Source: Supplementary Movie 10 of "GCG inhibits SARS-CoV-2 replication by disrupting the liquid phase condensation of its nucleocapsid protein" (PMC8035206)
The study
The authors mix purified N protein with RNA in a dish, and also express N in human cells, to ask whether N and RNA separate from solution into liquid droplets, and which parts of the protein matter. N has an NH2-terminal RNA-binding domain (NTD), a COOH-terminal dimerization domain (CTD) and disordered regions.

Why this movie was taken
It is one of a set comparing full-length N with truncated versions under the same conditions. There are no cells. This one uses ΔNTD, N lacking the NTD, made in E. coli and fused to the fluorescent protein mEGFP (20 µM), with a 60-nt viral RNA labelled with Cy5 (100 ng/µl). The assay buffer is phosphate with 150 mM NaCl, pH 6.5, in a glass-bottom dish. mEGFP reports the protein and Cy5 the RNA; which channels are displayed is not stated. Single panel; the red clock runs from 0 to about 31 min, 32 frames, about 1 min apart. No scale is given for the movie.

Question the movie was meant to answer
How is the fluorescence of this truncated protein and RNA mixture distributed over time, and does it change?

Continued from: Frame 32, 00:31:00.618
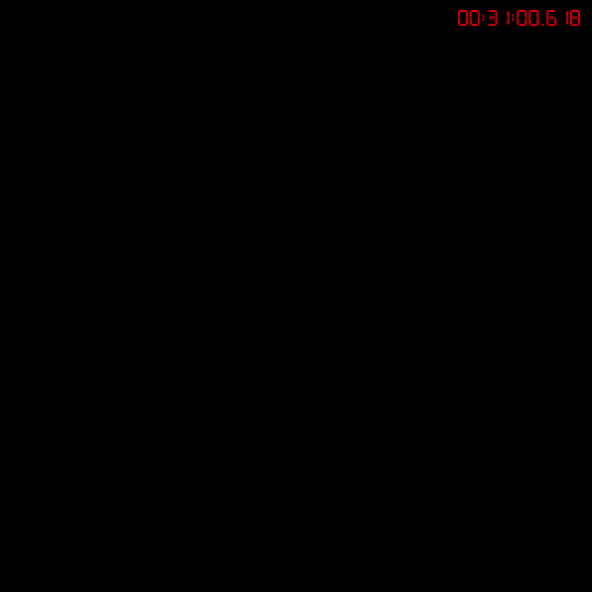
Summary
N packages the viral genome by binding RNA through its NTD, CTD and charged disordered regions, while the CTD pairs N into dimers. In other work, these many contacts let full-length N and RNA crosslink into liquid droplets. ΔNTD lacks one binding surface but should still dimerize and bind RNA, so this mixture tests whether the remaining contacts can build a condensed phase.

From 0 to about 31 minutes, the protein and RNA showed no visible droplet, aggregate or network anywhere in the displayed field, and nothing formed, grew, fused or dissolved. Only the clock advanced. In the companion movie at the same concentrations, full-length N had about half a dozen droplets at the start, and by 31 minutes fused and growing droplets carrying both mEGFP and Cy5 covered over two fifths of the field. ΔNTD and RNA therefore probably stayed dispersed as small complexes, with too few bridges between dimers and short RNA strands to form droplets. That is a guess: no mEGFP or Cy5 signal was ever seen, so a sample that was out of view, out of focus or too dim for the display would look the same.

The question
No mEGFP or Cy5 fluorescence attributable to the protein or RNA was visible at any time, so its distribution cannot be described, and no change was detected. Every frame supports this; those at 0, 4, 16, 21 and 31 minutes differ only in their clocks. The movie answers the question partly: ΔNTD shows none of the droplets that full-length N forms in this assay, but the frames cannot tell a dissolved mixture from an undisplayed one. The companions point both ways. The solution between full-length droplets is also black, so dissolved protein can be hidden, yet NTD alone and ΔCTD glow evenly, and the CTD alone stays black until mEGFP bodies appear at about 20 minutes. A need for the NTD would require matched display settings and proof that ΔNTD and RNA were present here. Reports from elsewhere disagree: N lacking the NTD condensed in two studies (PMC7737613, PMC7820290) but the 175–419 fragment did not in a third (PMC10605006).

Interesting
The movie shows no sample signal, so it offers no positive biological observation; two absences may be worth following up, both only if the sample was in view.

First, no condensates appeared late. Protein and RNA meet many times a second at these concentrations, and full-length N condenses at once with the same RNA, so a mixture still dissolved at 31 minutes may lie below its phase-separation threshold rather than nucleating slowly. Being near that threshold might also explain the disagreement between laboratories. My confidence is low. Raising protein, RNA length or crowding, or lowering salt, would map the threshold; adding preformed full-length N droplets as seeds would test for slow nucleation, although they might simply recruit ΔNTD.

Second, the even mEGFP glow seen with ΔCTD at the same 20 µM is absent. Either the display differs between recordings, or little ΔNTD-mEGFP is in the focal plane, for example because it stuck to surfaces or gathered out of view. My confidence is low. Raw intensities at fixed settings and a scan through depth would separate these, and fluorescence cross-correlation of mEGFP and Cy5 would test whether protein and RNA diffuse together.

